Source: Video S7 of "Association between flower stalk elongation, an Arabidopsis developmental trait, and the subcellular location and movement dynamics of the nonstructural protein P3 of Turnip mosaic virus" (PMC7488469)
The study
The authors compare P3 from two virus strains, UK 1 and JPN 1, that affect Arabidopsis development differently. They express fluorescently tagged P3 transiently in Nicotiana benthamiana leaves by agroinfiltration and image it by confocal microscopy.

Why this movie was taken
To follow tagged P3 in live leaf tissue over time. If it is Video S7, it shows P3[JPN1]-GFP 2 days after infiltration, without drug. Green is P3-GFP. P3 of other potyviruses had been linked to the endoplasmic reticulum (ER). Red is not labelled in the frames; it is probably chlorophyll autofluorescence (chloroplasts). Single panel, 30 frames; frame interval not stated, no printed clock. Scale bar 20 µm.

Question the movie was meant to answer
How is P3-GFP distributed in the cell, and how does its distribution behave over time?

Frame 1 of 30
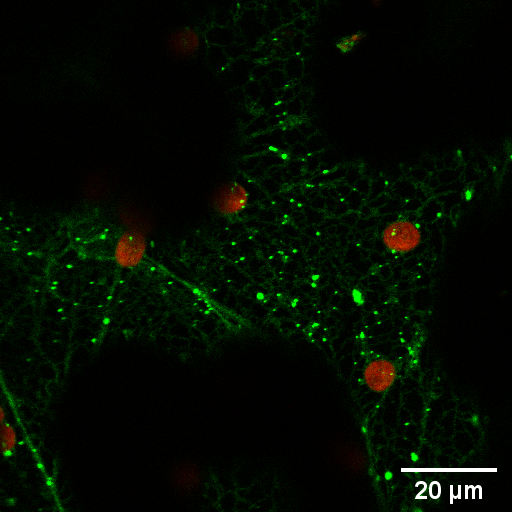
The cell here is probably a lobed epidermal pavement cell of *N. benthamiana*, seen through the thin cortical cytoplasm pressed between plasma membrane and vacuole. In plant cells the ER forms a polygonal network of tubules that is constantly remodelled, while myosins on actin drive much of the movement of Golgi and other organelles (PMC4033215). P3 is a potyviral membrane protein, and later work from this virus system describes P3 of the two strains as differing in ER-associated movement (PMC8531753). P3 is expressed here without the rest of the virus, so the movie tests where the protein goes by itself and whether host traffic moves it.

P3-GFP is already in two pools. A weak pool traces a fine mesh a few micrometres across, as expected for cortical ER, and thicker strands that are probably ER bundled along actin cables. A concentrated pool sits in many puncta of about 1 µm or less, plus a few larger bodies that may be clusters or aggregates, the largest about 4 by 2 µm. Puncta lie among the tubules, in rows along strands and against the chloroplasts, which are about 7 µm wide. They could be Golgi-associated bodies, ER-derived inclusions or overexpression aggregates; without a second marker, the frame cannot say. Motion remains to be seen.

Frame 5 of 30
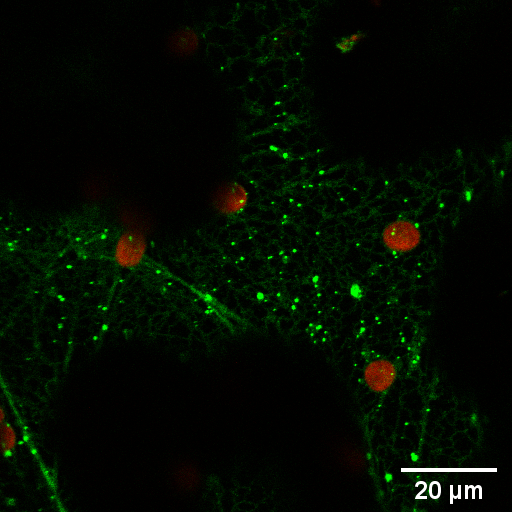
P3-GFP puncta run in file along the thick strand at the field's edge while many others hardly move in the mesh, which suggests that only part of the P3 pool is coupled to cytoplasmic transport at any moment. Three puncta in a row there advance about 5, 6 and 7 µm in the same direction, the rearmost farthest, so the file closes up. On the strand skirting the lobe edge, below the lower chloroplast, another advances steadily by 5–6 µm. On the thicker of the two strands from the left-hand chloroplast toward the lobe edge, a bright punctum barely moves at first, then gains about 2.5 µm. On the thinner one, a punctum runs about the same distance and halts. Chloroplasts stay in place, so tissue drift does not explain this. Directed runs and stop-and-go motion fit myosin-driven traffic on actin, or carriage with streaming ER. They make effective latrunculin treatment less likely, since that drug stops Golgi movement and leaves the ER relatively static (PMC4033215).

Off the strands, a small cluster near the lobe edge takes in a neighbouring punctum and rearranges, and the largest body shifts by only about 1 µm and rounds up; such bodies are probably tethered or corralled by the ER. The mesh persists with local rearrangement. Without a frame interval, speeds cannot be given.

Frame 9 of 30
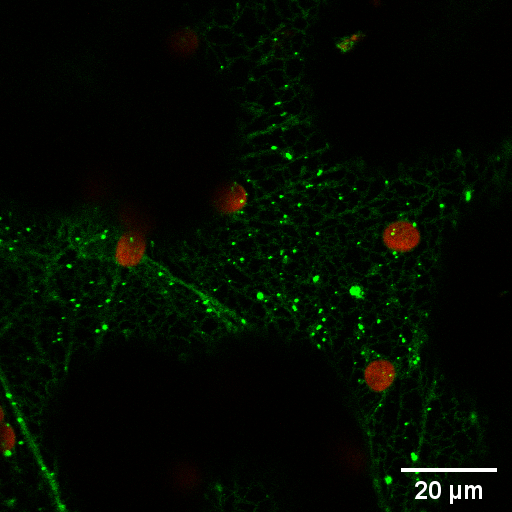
P3-GFP puncta now overtake one another on a shared strand, as expected if each is moved by its own motors. On the thick strand at the field's edge, a bright punctum catches a smaller one ahead, slips past it around frame 7 and leads by frame 9, having gone nearly 10 µm against about 6. A third behind them covers about 7 µm. The punctum that had just started on the thicker strand from the left-hand chloroplast keeps going about 9 µm, to the strand's end at the lobe edge. A fainter one advances about 5 µm along a thin strand toward the lobe edge.

Motion is not one-way. On the thinner strand from the left-hand chloroplast, two puncta, one of which had run outward earlier, drift back toward the chloroplast by about 1.5–2 µm, while a large one beside them stays. On the strand the first runner leaves, two smaller puncta barely move. Overtaking and reversal make uniform streaming alone a poor explanation; intermittent myosin engagement, or elastic tethering to ER, probably sets which ones move and which slip back.

In the mid-lobe mesh, away from any obvious strand, a small punctum sets off toward the lobe edge by about 4 µm. The largest body and many mesh puncta barely shift, while the ER-like mesh rearranges locally. Sustained runs further weaken the latrunculin reading.

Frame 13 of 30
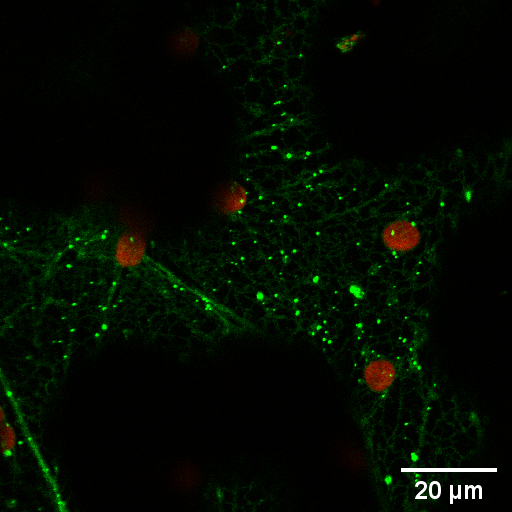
P3-GFP puncta switch between pausing and running, so the mobile and stationary pools noted earlier exchange members. On the thicker strand from the left-hand chloroplast, the two puncta that had stayed put now set off toward the lobe edge: the rear one closes on the front one, which waits and then advances too (about 4 and 2 µm). On the thick strand at the field's edge, the leading punctum exits, its follower advances about 6 µm and then stalls, and a third comes up behind. West of the left-hand chloroplast, a punctum at rest since the start sets off around frame 11 and gains over 3 µm.

On the thinner strand from that chloroplast, the punctum that had drifted back turns outward again by about 2.5 µm. Beside this strand a mesh punctum starts moving and runs about 5 µm toward it. The small mid-lobe runner continues by about 5 µm.

Near the lobe edge above the upper chloroplasts, a punctum leaves a bright body and travels about 4 µm. A similar one had reached the body's other side just before frame 9, so it probably passed by the body; splitting is less likely.

Intermittent myosin engagement with actin probably explains these starts, stalls and turns, with release from ER tethering as an alternative. Many mesh puncta still barely move, and the ER-like network persists.

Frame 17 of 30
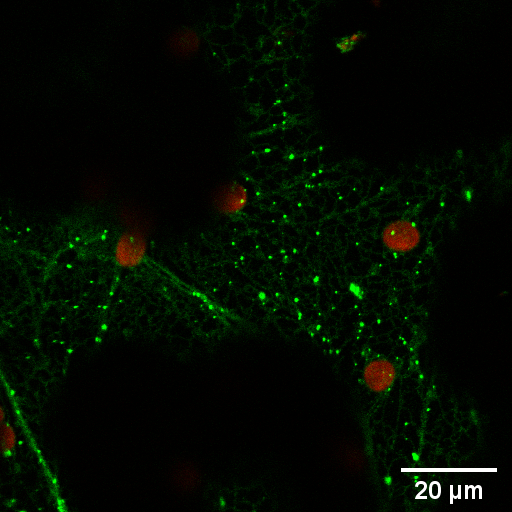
P3-GFP puncta reach stalled ones on the same strands, and at least one goes past, so each punctum seems to engage and release its transport separately. The mesh punctum that was nearing the thinner strand from the left-hand chloroplast joins it, meets the large immobile punctum at frame 15, emerges beyond it at frame 16 and halts beside another, nearly 8 µm from its frame 13 position; the large one stays. A stalled body therefore does not block the track.

On the thick strand at the field's edge, the stalled follower shifts by less than 1 µm, while the third punctum advances steadily by about 6 µm and narrows the gap from about 10 to 4 µm; a fourth trails it. On the thicker strand from the left-hand chloroplast, the rear punctum gains about 4–5 µm but slows as it reaches the nearly stationary group ahead, leaving them bunched. Tethering to ER, or obstacles along the actin, could hold such groups; fusion is not shown.

West of that chloroplast, the newly released punctum runs on by about 6–7 µm, and two others move in file along a thin strand at the lobe edge by about 3–4 µm. The small mid-lobe runner also reaches the lobe edge. The largest body lengthens in place. Many mesh puncta and the ER-like network persist, so a slowly exchanging pool coexists with myosin-like runs.

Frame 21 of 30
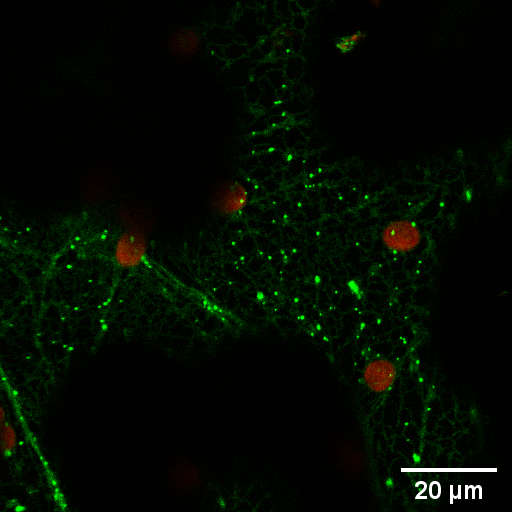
P3-GFP puncta now clearly bypass stalled neighbours. On the thick strand at the field's edge, the third punctum draws level with the stalled follower at frame 19, passes it and runs on, about 7 µm in all, while the follower hardly moves. On the thinner strand from the left-hand chloroplast, a punctum covers about 6 µm in similar steps, past a stationary pair and up to the large immobile punctum; its even pace makes bypass likelier than exchange with a pair member. A second punctum follows by about 5 µm. Bypass means that a stalled punctum does not block its track, and fits independent myosin engagement.

West of that chloroplast, the punctum that had run outward turns at frame 18 and comes back by about 2.5 µm, so a single P3 body can travel both ways. Actin of mixed polarity could allow this, as could recoil of ER to which it is attached.

On the thicker strand from the same chloroplast, the bunched puncta creep and spread slightly but remain resolved, still without evidence of fusion. New P3-GFP signal appears where this strand meets the chloroplast, resolves into a short row and barely advances; it may have entered from another focal depth.

The largest body stretches further, to more than 4 µm long. Many mesh puncta remain in place.

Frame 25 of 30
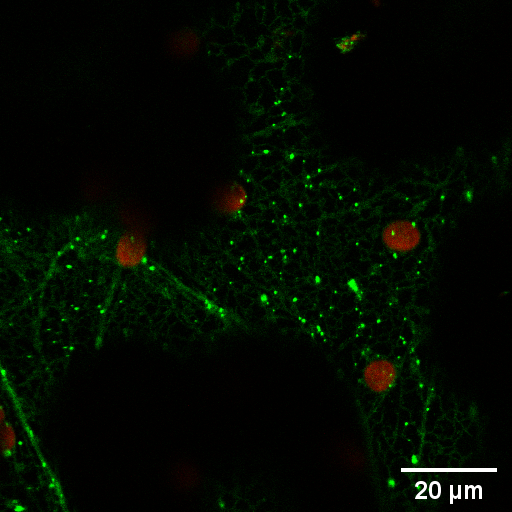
Even long-stalled P3-GFP bodies can be released. On the thinner strand from the left-hand chloroplast, smaller puncta reach the large immobile punctum, lie against it and slip along its flank. By frame 24 it moves off with small ones beside it, covering about 3–4 µm to the strand's end at the lobe edge, where it dims, probably leaving focus. On the thick strand at the field's edge, the follower stalled since frame 12 also departs and leaves the field; it begins to move around frame 22, just before another punctum catches up. Arrivals may bring motor-bearing membrane, but this second release starts before contact, and earlier arrivals passed both bodies without moving them, so coincidence is quite possible. The loose appearance of the first body comes at least partly from the arrivals and does not show that it is a cluster.

Farther back on the field-edge strand, two puncta run together by about 7 µm, and another advances about 4 µm with lengthening steps, as if myosin engagement improves or a tether gives way. At the left-hand chloroplast, one punctum of the new signal stays while the other moves 1–2 µm and slows. West of it, a punctum appears beside a stationary one and travels about 2 µm along a strand, while the one that had reversed ends its return.

The stretched mid-lobe body and many mesh puncta remain in place.

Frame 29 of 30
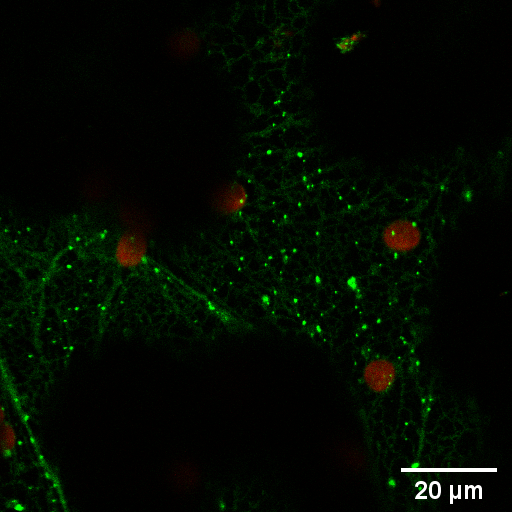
P3-GFP puncta on the thick strand at the field's edge move at both matched and unmatched pace. Two in file each advance about 5.5 µm in similar steps of about 1.3 µm, whereas two behind them gain only 2–2.5 µm. Ahead, a brighter spot resolves into parts: one darts forward by about 6 µm while another goes half as far and then lags. Matched runs, as seen in the first frames, could reflect similar myosin-driven runs or a shared stream, so streaming deserves some weight here. Uniform flow does not explain neighbours on one strand that move at such different rates.

West of the left-hand chloroplast, the punctum that had just set off continues steadily by about 6 µm, following the curve of its strand, which strengthens the case for an actin-supported track. On the thicker strand from that chloroplast, the front of the bunch disperses and dims toward the lobe edge, perhaps leaving focus, and the punctum near the chloroplast creeps on slowly.

The mid-lobe body shortens because its dim tail separates into small granules left behind, while the head moves less than 1 µm away from them. This suggests a cluster that can come apart. The ER-like mesh and its largely stationary puncta persist.

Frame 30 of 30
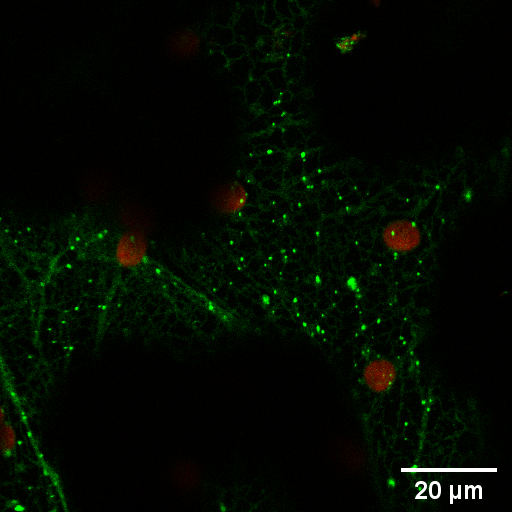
The P3-GFP system ends the movie still mixed: some puncta ride strands while neighbours on the same strand wait. Of the two that had run in step on the thick strand at the field's edge, the front one gains another 1.3 µm, but its follower nearly stops, so their matched pace was temporary. Farther ahead, the punctum that darted off gains about 1.5 µm, and the lagging spot resolves into two, with one part about 1 µm ahead of the brighter part. Shared streaming may contribute, but these differences suggest individual motor engagement or tethering too.

On the thicker strand from the left-hand chloroplast, a small punctum runs nearly 2 µm between a punctum behind it and a bunch ahead that both hardly move. The punctum on the curved strand west of the chloroplast gains about 1 µm.

The mid-lobe body, with its granules trailing behind, most mesh puncta and the ER-like network persist. Overall, P3-GFP occupies a stable ER-like membrane pool plus puncta that move intermittently, probably by actomyosin. The movie alone identifies neither the motor nor the compartment.

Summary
P3-GFP occupies two pools in what is probably an *N. benthamiana* pavement cell. A weak pool traces a polygonal, ER-like mesh and thicker strands; a concentrated pool forms puncta and a few larger bodies. Both are present at frame 1 and persist to frame 30, while the mesh rearranges locally. Elapsed times and speeds cannot be given because the frame interval is unknown. GFP and chlorophyll signals both fade by about 15–18%, so slow overall dimming is probably bleaching.

Puncta run along strands from frames 1–5 onward, three of them in file on the strand at the field's edge, and in different directions on different strands. They stop, restart and overtake: runners pass others on the same strand around frames 7, 16 and 19. Some reverse, drifting back 1.5–2 µm (frames 5–10) or turning after a run of about 11 µm (frame 18). Mesh puncta at rest can be recruited (frames 6–13), and two long-stalled bodies leave by frame 25. Puncta moving in step later separate (frames 25–30). Chloroplasts stay in place, so drift is not the cause. Plant myosins on actin probably drive the runs, with some carriage by streaming; ER tethering probably holds the many mesh puncta that barely move.

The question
The movie answers the question partly. It shows the distribution well: P3-GFP lies in a reticular, ER-like network and in puncta on it, along strands and beside chloroplasts (frame 1), and this pattern lasts to frame 30. The behaviour is also clear: a mobile minority makes directed, intermittent and sometimes reversing runs (frames 1–30), while about four in five of the puncta that could be followed throughout end within 1 µm of their start. That share undercounts the fastest, which are hard to follow automatically. Sustained runs make effective latrunculin treatment unlikely, since that drug stops Golgi movement and leaves the ER relatively static (PMC4033215); this supports the untreated Video S7 reading without proving it. Compartment identity, motor and speed remain unresolved, because there is no ER, Golgi or actin marker, no identified drug comparison and no frame interval. One cell cannot compare the strains.

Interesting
1. The largest mid-lobe body rounds up by frame 7, stretches to about 4.5 µm by frames 20–25, then leaves a dim granular tail behind (frames 26–30), while its centre shifts about 3 µm over the movie. It is probably a deformable cluster pulled by ER or actin; rotation alone would not leave a tail. Confidence in the shape change is high, in its cause low. Test: z-stacks, photobleaching, and ER and actin markers.

2. Stalled bodies are both bypassed and released. Two were passed by runners without moving (frames 15–16 and 18–20), yet both left later as other puncta arrived (frames 21–25), one starting just before contact. Arrivals could bring motors, or the timing could be chance. Confidence in bypass is high, in a trigger low. Test: measure release rates with and without arrivals in many cells, and with dominant-negative myosin XI tails.

3. Several puncta stay against chloroplasts, notably three on the right-hand chloroplast that shift less than 1 µm in frames 1–30. They may mark ER–chloroplast contacts; replication of many potyviruses is associated with chloroplasts (PMC5322494). Confidence in persistence is high, in contact low, since overlap in one plane is not contact. Test: envelope and ER markers, z-stacks, and comparison with chance overlap.

